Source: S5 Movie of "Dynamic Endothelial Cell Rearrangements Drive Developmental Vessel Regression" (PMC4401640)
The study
The authors use fixed mouse retinas and live zebrafish embryos to ask how superfluous vessel connections are removed during development, and what becomes of the endothelial cells (the cells lining vessels) in them.

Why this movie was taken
It follows endothelial nuclei in a zebrafish intersegmental vessel (ISV) during the stage when ISVs, which first sprout from the aorta, may be contacted by sprouts from the posterior cardinal vein. The embryo, Tg(Fli1a:dsRedEx); Tg(Fli1a:nEGFP), is given as 48 h post-fertilization; no other treatment is stated. Confocal time-lapse. Middle panel: merge, endothelial cells red (dsRedEx), endothelial nuclei green (nEGFP), yellow where both are bright. Left and right panels appear to be the red and green channels in inverted grey (signal dark). The long, roughly vertical vessel is the ISV; other vessels are not labelled. The printed clock runs 00:00 to 23:00, read as hours:minutes; 70 frames imply about 20 min per frame. No scale bar in the frames.

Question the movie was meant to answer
What do individual endothelial cells and their nuclei do, and what is their fate, while the connections of an intersegmental vessel are being remodelled?

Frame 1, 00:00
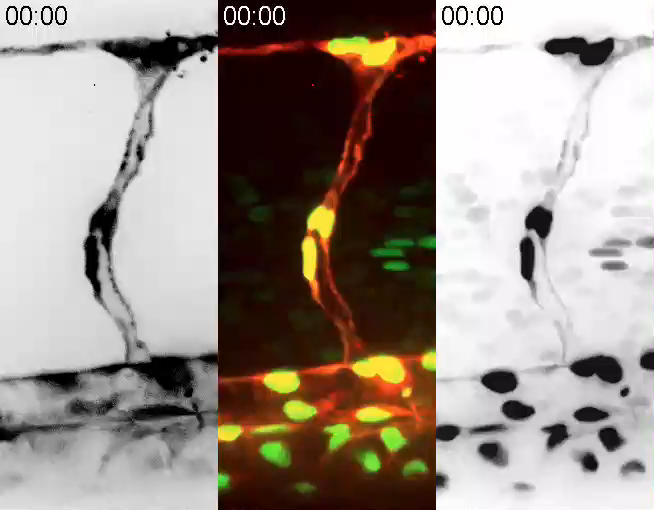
The intersegmental vessel (ISV) is a tube only a few endothelial cells long, running between the somites from the dorsal aorta up to the dorsal longitudinal anastomotic vessel (DLAV). Its cells first sprout from the aorta, so it starts as an artery. In zebrafish, a second wave of sprouts then leaves the posterior cardinal vein, and some of these join an ISV. For a while the ISV can drain both ways, until either the aortic or the venous connection is lost. The movie asks what happens to the cells of a lost connection: do they die, or move into neighbouring vessels? Cytoplasmic dsRedEx shows the cell bodies and nEGFP lets each nucleus be followed.

At the start the ISV still reaches the aortic roof, and its paired dsRedEx walls around a dim core suggest it has a lumen, although flow cannot be seen. Two nuclei sit mid-vessel, one just above the other, and the stretch down to the aorta is thin and has no nucleus, so it is probably made of cytoplasm extended from cells above or below. More nuclei cluster at the DLAV junction. Beside the ISV base, a thin process with a small nEGFP-positive body crosses the aorta's flank, possibly a venous sprout, though no join to the ISV is clear. The faint elongated nuclei in the somite are probably muscle.

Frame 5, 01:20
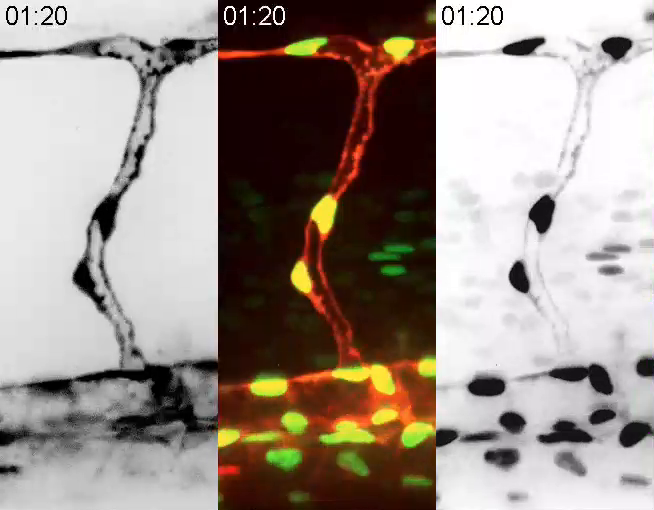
The ISV's endothelial cells are rearranging within an intact tube. The two mid-vessel nuclei draw apart: the lower one rounds up early and slides toward the aorta along one wall, while the upper one shifts slightly dorsally. Cells at the DLAV junction also spread, their nuclei parting in opposite directions along the DLAV and exposing paired walls there. This is probably cells migrating over one another while keeping their junctions. The aortic connection persists, with both walls still traceable to the base, so there is no sign of pruning yet.

Below, a nucleus on the aorta's flank probably divided: its nEGFP blurred and elongated at 00:20, and two smaller nuclei lay in its place by 00:40. Beside the ISV base, dsRedEx-positive cytoplasm thickens across the aorta's flank, with a faint extension above the aortic roof by 01:20. This fits a venous sprout climbing dorsally, but it has not visibly joined the ISV. The small nEGFP-positive body drifts away and is lost from view; its fate is unclear.

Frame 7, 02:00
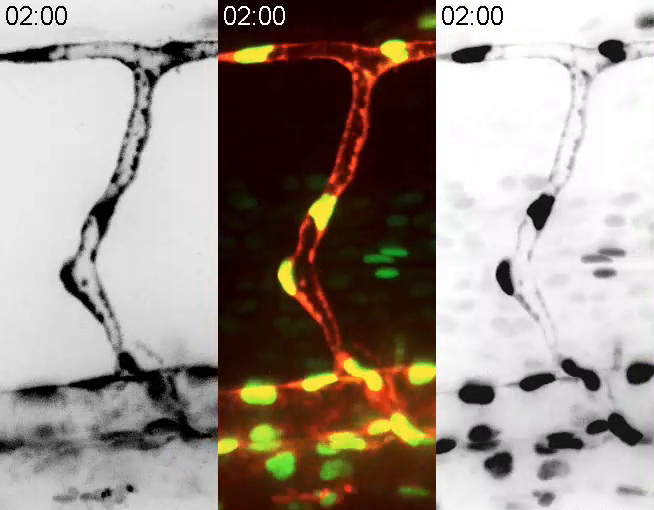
The cells at the ISV's aortic junction are changing shape while the presumed venous sprout rises behind them. A short dsRedEx-positive arm links the ISV foot by 01:40 to a nucleus that has sat in the aortic roof beside the foot since the start. By 02:00 that nucleus has stretched obliquely out of the roof into the arm, with a waist, probably from squeezing through a narrow passage, though two overlapping nuclei are possible. Its starting place suggests an aortic or ISV-base cell rather than a sprout cell.

The sprout's own nucleus lies lower, beside the aortic floor, elongated along a strand of cytoplasm that runs up the aorta's flank. Above the roof a faint beaded process now points toward the ISV, but no join is clear.

The ISV still touches the aortic roof, but its foot is narrower, and the aortic nucleus that lay beneath it has moved along the roof away from the sprout. The aortic link is therefore not lost, and no cell in it looks to be dying.

The mid-ISV nuclei keep their positions, the lower one flattening against its wall. Along the DLAV, one nucleus keeps migrating away from the junction, and paired walls extend behind it, suggesting a lengthening or widening lumen.

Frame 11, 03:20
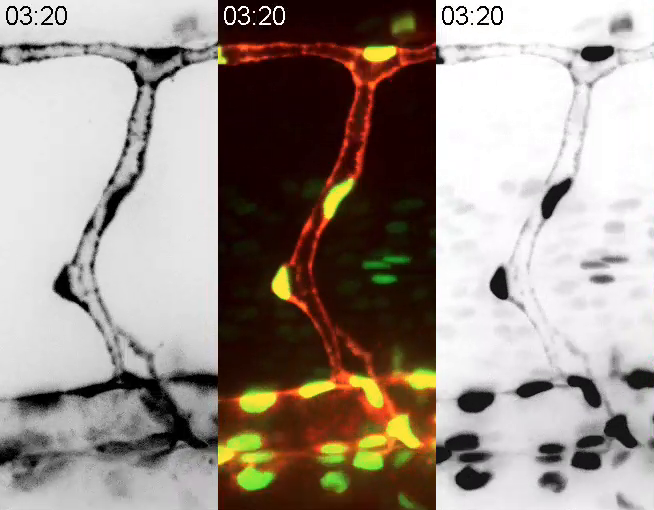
The presumed venous sprout now meets the ISV through a separate arm above its aortic foot, so the vessel has two roots. A faint dsRedEx-positive process over the aortic roof firms up by 02:40. From 03:00 it reaches the ISV wall and runs unbroken down the aorta's flank to the sprout nucleus below. That nucleus becomes triangular, its apex pointing up the strand, as if the cell were pulling or being drawn toward the ISV. The arm is too thin to show a lumen, so this is contact, not proven perfusion.

The aortic-roof nucleus that had stretched toward the ISV foot withdraws to the roof by 03:20, so its cell makes only a brief excursion and adds no nucleus to the ISV.

The aortic foot remains narrow but attached. In the ISV, the upper nucleus elongates and migrates dorsally while the lower one stays put, bulging outward. A DLAV nucleus returns over the junction, showing that these cells can reverse direction. No endothelial cell is visibly dying.

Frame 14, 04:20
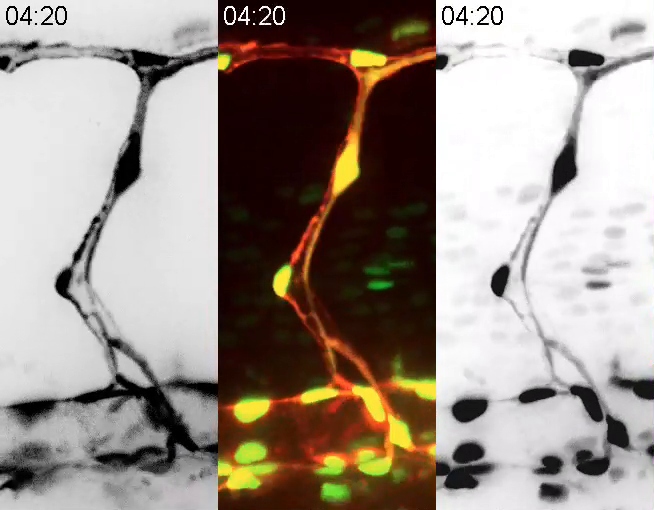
The upper ISV cell is probably entering mitosis. Its nucleus kept climbing as a compact oval until 04:00. By 04:20 it is swollen and diamond-shaped, and nEGFP has spread into the surrounding cytoplasm, as happens when the nuclear envelope breaks down. No condensed chromosomes or daughter nuclei are visible yet. The escaped reporter outlines one very long cell, reaching up into the DLAV and down one ISV wall past the fork into the aortic foot, where nEGFP relative to dsRedEx rises from about 0.1-0.3 to 0.5-0.6. At least part of the foot is therefore probably this cell's cytoplasm, which supports my guess that the nucleus-free stretches belong to distant cells.

The paired walls above this nucleus and in the adjoining DLAV merge into a narrow strand, so the lumen there has narrowed or collapsed. In other ISVs, mitosis collapses the lumen of tubes made of single cells but not of multicellular ones (PMC4610218).

The sprout arm thickens, consolidating its contact with the ISV, and its nucleus becomes more compact. By 04:20 a curved strand below links the arm to a nucleus near the presumed vein, strengthening the case for venous origin. The aortic foot is thin but still attached.

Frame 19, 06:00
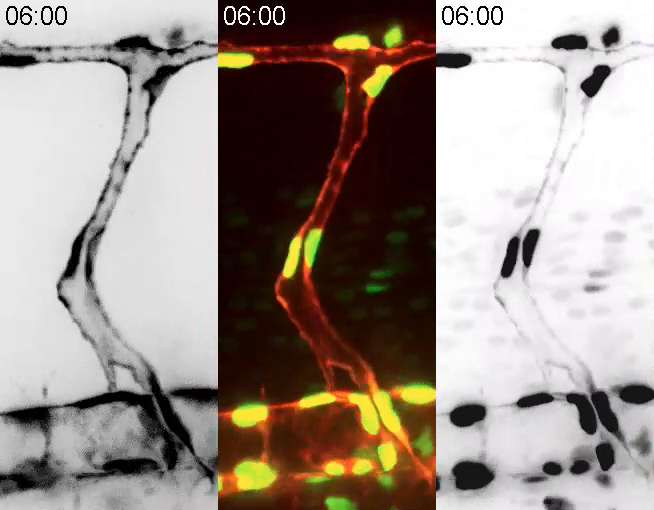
The upper ISV cell has completed mitosis, and its daughters add cells to the vessel. By 04:40 two small nuclei lie in line along the vessel axis. nEGFP then fades from the cytoplasm, including the aortic foot, as it is imported into the re-formed nuclei. The daughters part quickly: one reaches the DLAV junction by about 05:20, while the other migrates toward the aorta and by 06:00 lies opposite the older mid-ISV nucleus, which has elongated and shifted slightly dorsally.

The lumen reopened by 04:40, so its narrowing was temporary, probably linked to mitotic rounding. Paired walls then spread apart down the lower ISV, which now tapers into the presumed venous arm. The sprout nucleus climbs that arm and stretches alongside the aortic roof. A second nucleus has risen from beside the vein to the foot of the arm by 04:40 and stays below the first, probably following.

The aortic foot stays attached but is shorter and narrower, as the fork moves toward the aorta. This suggests the venous root is becoming favoured, although flow is unseen. No cell visibly dies.

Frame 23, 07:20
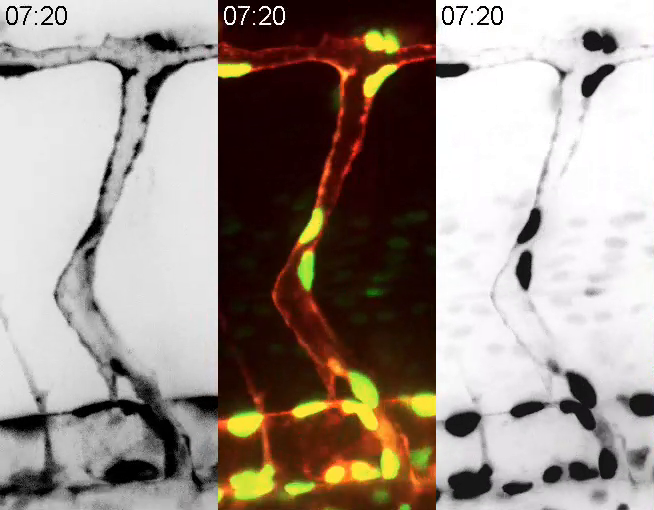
The venous root is gaining cell mass as the presumed sprout cell moves up into the base of the ISV. Its nucleus starts beside the aortic roof, climbs steadily from 06:20, and by 07:20 lies mostly above the roof, in the arm itself. Behind it the arm thickens into a broad dsRedEx-positive column reaching down to the next nucleus near the vein, while an oblique strand splits off and thins. This fits a multicellular venous connection, though no lumen is clear within it.

The aortic foot is still attached as a short thread. From 06:40 dense cytoplasm gathers at the fork above it, either the climbing cell's leading edge or cell material drawn up from the foot; this frame cannot distinguish them.

The two mid-ISV nuclei slide past each other on opposite walls, one moving dorsally and the other slightly toward the aorta, so cells keep exchanging positions inside an open tube. A DLAV nucleus crosses the junction to join its neighbour. Further along the aorta, another thin process extends dorsally, possibly a second sprout. No endothelial cell visibly dies.

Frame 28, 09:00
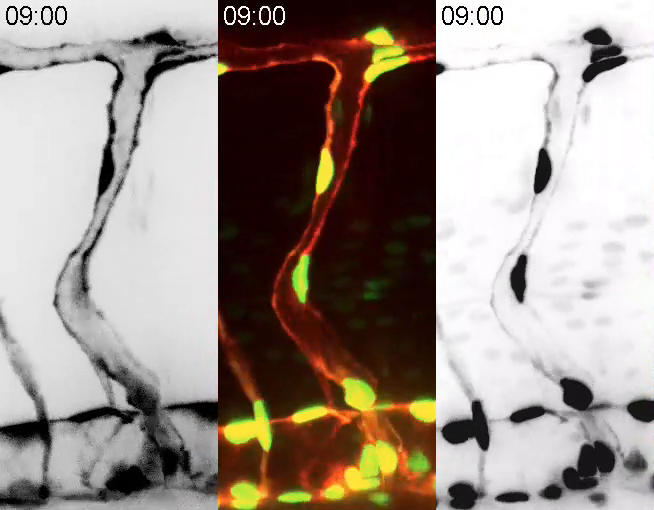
The two roots are being remodelled by cells moving in opposite directions. The leading presumed venous cell stalls at the fork, its nucleus rounding up just above the aortic roof, while the nucleus behind it stays low in the root. The nucleus that had sat in the aortic roof beside the ISV foot since the start instead elongates from 07:40 and slides down the aorta's flank, joining the cluster near the presumed vein by 09:00. Its cell is therefore leaving the neighbourhood of the aortic foot, perhaps giving up that junction or joining the new root; the frames cannot tell which.

The lower ISV's paired walls now widen down to the stalled nucleus, and the dense cytoplasm at the fork thins out. Below the roof, the arm becomes a paler column with darker edges, so a lumen may be opening there, though flow is unproven. The aortic foot persists as a thread without a nucleus.

The upper mid-ISV cell migrates dorsally along one wall while the lower one stays near the bend. Further along the aorta, a nucleus leaves the ventral cluster, climbs the second process and spans the aortic roof by 09:00, supporting a second venous sprout. No endothelial cell visibly dies.

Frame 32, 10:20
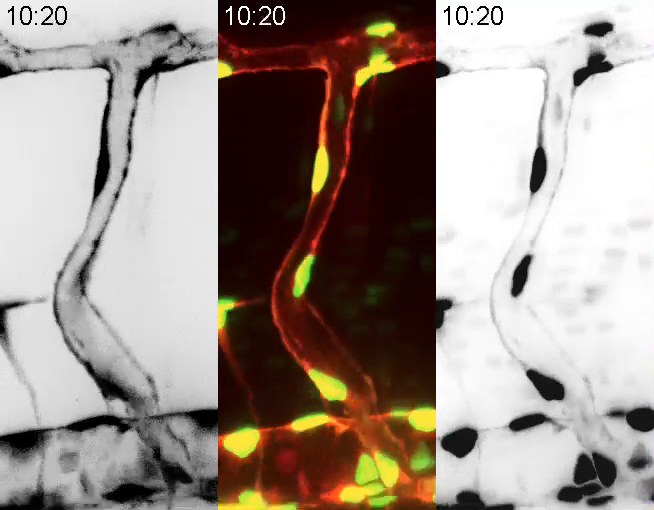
The presumed venous cell stalled at the fork now joins the ISV wall. Its nucleus stays rounded above the aortic roof until 09:40, then climbs and flattens along one wall, tapering dorsally by 10:20. The narrow ISV segment above the bend has widened, and the pale interior runs down toward the venous column, so a continuous lumen is plausible, though flow is unseen. The aortic foot persists throughout as a short thin strand between the ISV wall and the aortic roof, beside this nucleus, so the arterial root is reduced but not detached.

The second sprout's cell moves much faster: its nucleus clears the aortic roof by 09:20 and reaches mid-trunk by 10:00. There it turns, extending a thin process toward the ISV bend while its trailing strand thins. In zebrafish, venous-derived cells that migrate to the horizontal myoseptum become parachordal lymphatic precursors (PMC9042226), so this sprout is probably lymphatic.

The mid-ISV nuclei hold position, and no endothelial cell visibly dies.

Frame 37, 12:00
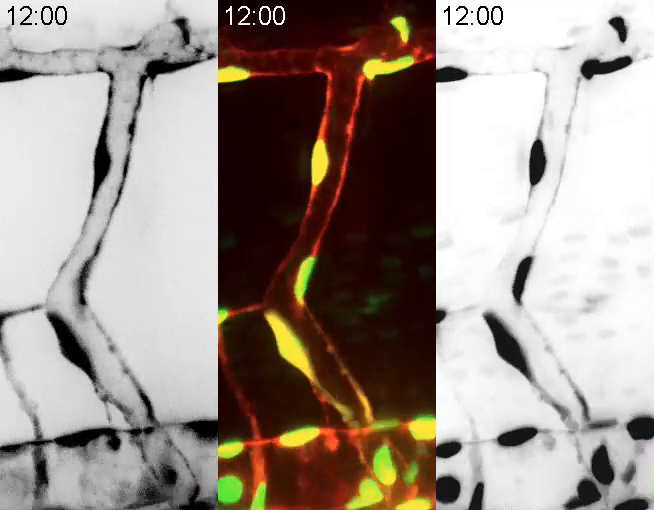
The ISV is now built mainly onto its venous root, though flow is not shown: paired walls run from the bend down across the aorta's flank. The presumed venous cell migrates up one wall, slowly until 11:00, then faster, nearing the bend by 11:40. At 12:00 its nEGFP fills a swollen spindle-shaped body and extends down the wall, probably mitotic entry with nuclear envelope breakdown; chromosomes and daughters are not visible. The opposite wall near the base also carries nEGFP, but it was already rising there from about 11:00, before this mitosis, so it probably belongs to a different cell.

The aortic foot remains a thin thread from the ISV wall to the aortic roof, with no visible lumen or nucleus, suggesting a regressing connection. The dividing cell's nEGFP does not spill into it, so the thread is probably another cell's cytoplasm.

The presumed lymphatic precursor's process contacts the bend by about 11:00, its tip overlapping the ISV by 11:40, and the wall sharpens into a corner there, probably under tension. In the aortic roof, a cell blurs at 11:00 and two nuclei follow, one in the roof and one on the flank, a probable division. No endothelial cell visibly dies.

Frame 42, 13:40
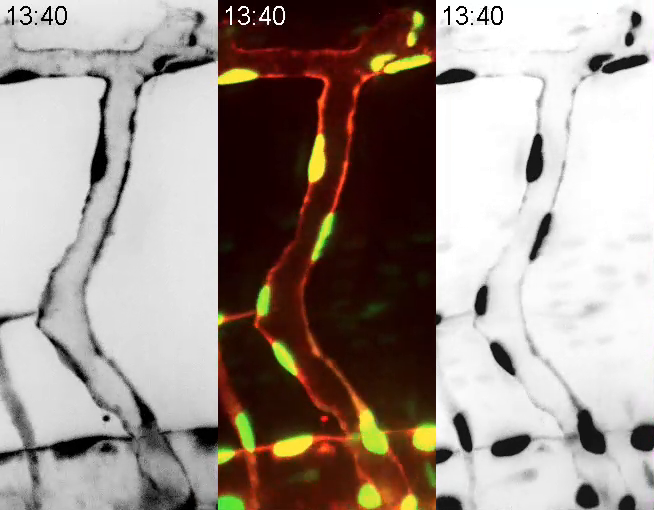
The ISV has lost its visible aortic link, so its arterial root appears pruned in favour of the venous one. The foot thread is still traceable at 12:20, but from 12:40 only an isolated dsRedEx-positive dot remains between the ISV wall and the aortic roof. The dot has no nEGFP, so it is probably a cytoplasmic remnant of the broken thread, not a dying cell.

The presumed venous cell completes mitosis: its nEGFP body is notched at 12:20 and two nuclei lie in line by 12:40. One daughter rounds the bend dorsally while the other stays below, and the lumen there widens.

The nucleus that had stayed low in the venous root climbs the aorta's flank to the roof by 12:40 and tapers into the opposite ISV wall by 13:40. The nEGFP on that wall outlasts the division and runs into this nucleus, so it belongs to this arriving cell. The venous root thus grows by division and migration.

The presumed lymphatic precursor's tip lies across the ISV at 12:20 and has pulled back to the wall by 13:00, where the corner sharpens. A further nucleus climbs the same lymphatic path to the aortic roof.

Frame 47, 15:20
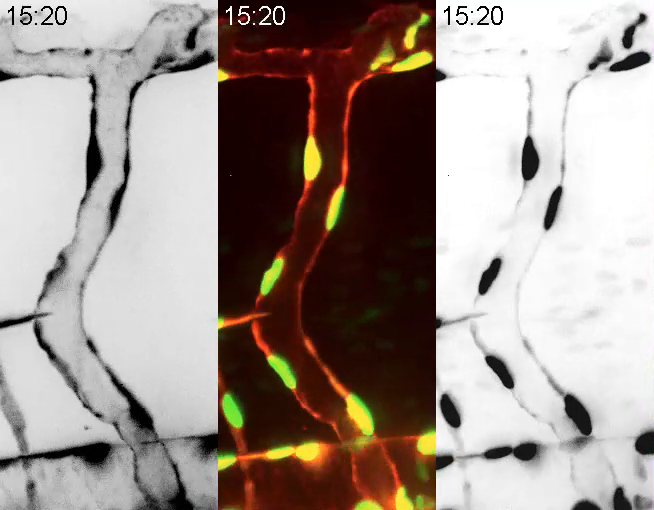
The pruning now looks settled: no aortic link re-forms, and the dsRedEx-positive dot left by the foot shrinks to a faint speck by 15:20. It is probably a cell remnant being broken down or cleared, and it never carries nEGFP, so no nucleus is lost with it.

The venous root consolidates. Its newest cell pulls its nucleus above the aortic roof by 14:00, then stays there, flattening along the wall. Below it, paired walls become clearer across the aorta's flank, consistent with a lumen continuous with the ISV. The dorsal daughter of the earlier division keeps climbing, fastest after 14:40, separating from its sister near the bend.

The presumed lymphatic precursor's process thickens at 14:40 and by 15:00 its tip crosses the ISV again, passing over or under it, so it probes repeatedly. The wall's corner rounds off, as if tension was released.

An aortic-roof cell probably divides: nEGFP fills its spindle-shaped body at 14:40, and two nuclei lie there by 15:20. No endothelial cell visibly dies.

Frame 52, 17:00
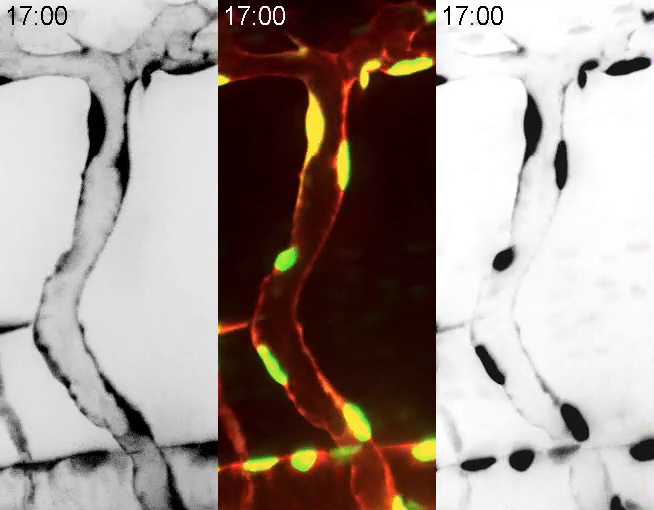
The re-rooted ISV is now redistributing its cells dorsally, and another mitosis is probably starting. Both upper ISV cells climb opposite walls toward the DLAV. At 17:00 the leading one swells inward and its nEGFP spreads into the cytoplasm along the wall, consistent with nuclear envelope breakdown; no daughters are visible yet. The lumen narrows beside it but stays open, unlike the near-collapse around 04:20.

The same nEGFP lights the base of a thin process that has grown from the DLAV roof since about 16:00, so this protrusion probably belongs to the dividing cell, which therefore spans from the ISV across the DLAV. Another DLAV nucleus hooks over the junction.

The venous-derived sisters separate only slightly, the dorsal one becoming compact after 16:00, while the basal cell holds its place above the aortic roof. The broken foot's last speck is gone by 15:40, and no aortic link returns.

The presumed lymphatic precursor gradually pulls its tip back from across the ISV to the wall, so that crossing was exploratory rather than a lasting join. The cell following it leaves the field. The paired aortic-roof nuclei draw apart, supporting that division. No endothelial cell visibly dies.

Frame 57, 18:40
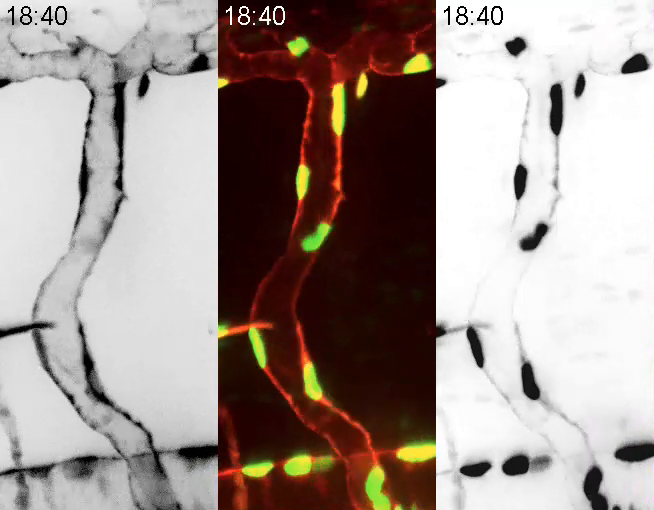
Two ISV cells complete division here, adding cells at both ends of the re-rooted vessel while its lumen stays open. In the upper ISV, the mitosis suspected at 17:00 yields two nuclei by 17:40. The dorsal daughter migrates quickly into the DLAV, reaching the base of its earlier protrusion by 18:40, while its sister slides ventrally along the wall.

The basal venous-root cell follows. At 17:40 its nEGFP floods a spindle-shaped body and a broad sheet spanning the root below the aortic roof, so this cell may partly wrap the lumen. By 18:00 two nuclei are visible: one climbs the ISV wall, the other descends into the root beside an older nucleus. Sisters thus spread in opposite directions rather than all moving dorsally.

The dorsal venous-derived cell deforms its nucleus and crosses the tube to the opposite wall, without dividing. The presumed lymphatic precursor extends across the ISV again, so its earlier retraction was temporary. No aortic link returns, and no endothelial cell visibly dies.

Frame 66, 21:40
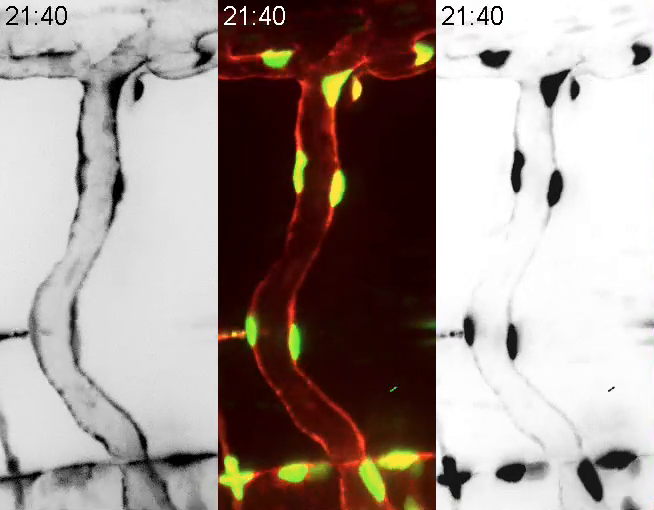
The re-rooted ISV is settling into a stable tube: its cells shift along it without dividing, and its lumen stays open from the venous root to the DLAV. No nucleus floods its cytoplasm with nEGFP.

The venous-derived cell that crossed the tube flattens on its new wall by 19:20, then migrates dorsally, drawing level with the ventral daughter of the upper ISV division on the other wall by 20:20. Venous-derived and original ISV cells thus line the same stretch of tube. Lower down, two cells glide dorsally on opposite walls and end level with each other at the bend. One root nucleus rises to the aortic roof by 21:40, so cells still move up from the venous side.

The top ISV nucleus broadens into a triangle at the DLAV junction, possibly drawn into the branch; the nearby daughter in the DLAV flattens along it from 20:00.

The presumed lymphatic precursor keeps a shortening, fainter tip across the ISV, and by 21:40 its process turns beaded, possibly retracting. Another nucleus climbs its path, reaching the aortic roof by 21:20; its cross shape there is probably overlap with a roof nucleus. No aortic link returns, and no endothelial cell visibly dies.

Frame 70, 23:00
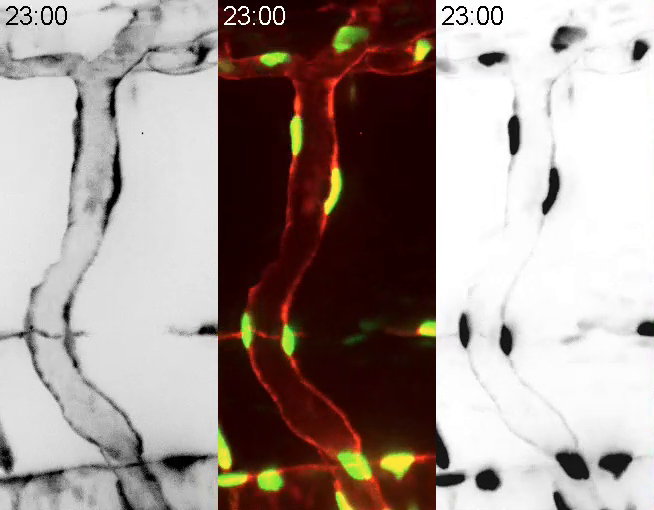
The ISV ends the movie as an open tube on a venous root, and its cells are still moving dorsally. The top ISV cell leaves for the DLAV: its nucleus enters the junction at 22:00, elongates with a waist at 22:20, probably while squeezing through, and lies in the dorsal branch by 22:40. Behind it, the upper cell on the opposite wall climbs, mostly by 22:00, while its neighbour and the two bend cells hold position. At the base, one root nucleus crosses the aortic roof and broadens, and another appears below it.

At the bend, the presumed lymphatic precursor's process spans the whole ISV by 22:00 and extends past its far wall, toward another cell at the same level; a gap remains. The cross-shaped nucleus separates into a climbing and a roof nucleus, confirming overlap.

The compact DLAV nucleus that had hooked over the junction fades abruptly at 22:00, in the same interval in which that far-side cell comes into view. The imaged depth probably changed, so neither its loss nor the newcomer's sudden arrival need be real. No cell visibly dies: the lost aortic foot left only a nucleus-free remnant, so pruning here fits cell rearrangement, not death.

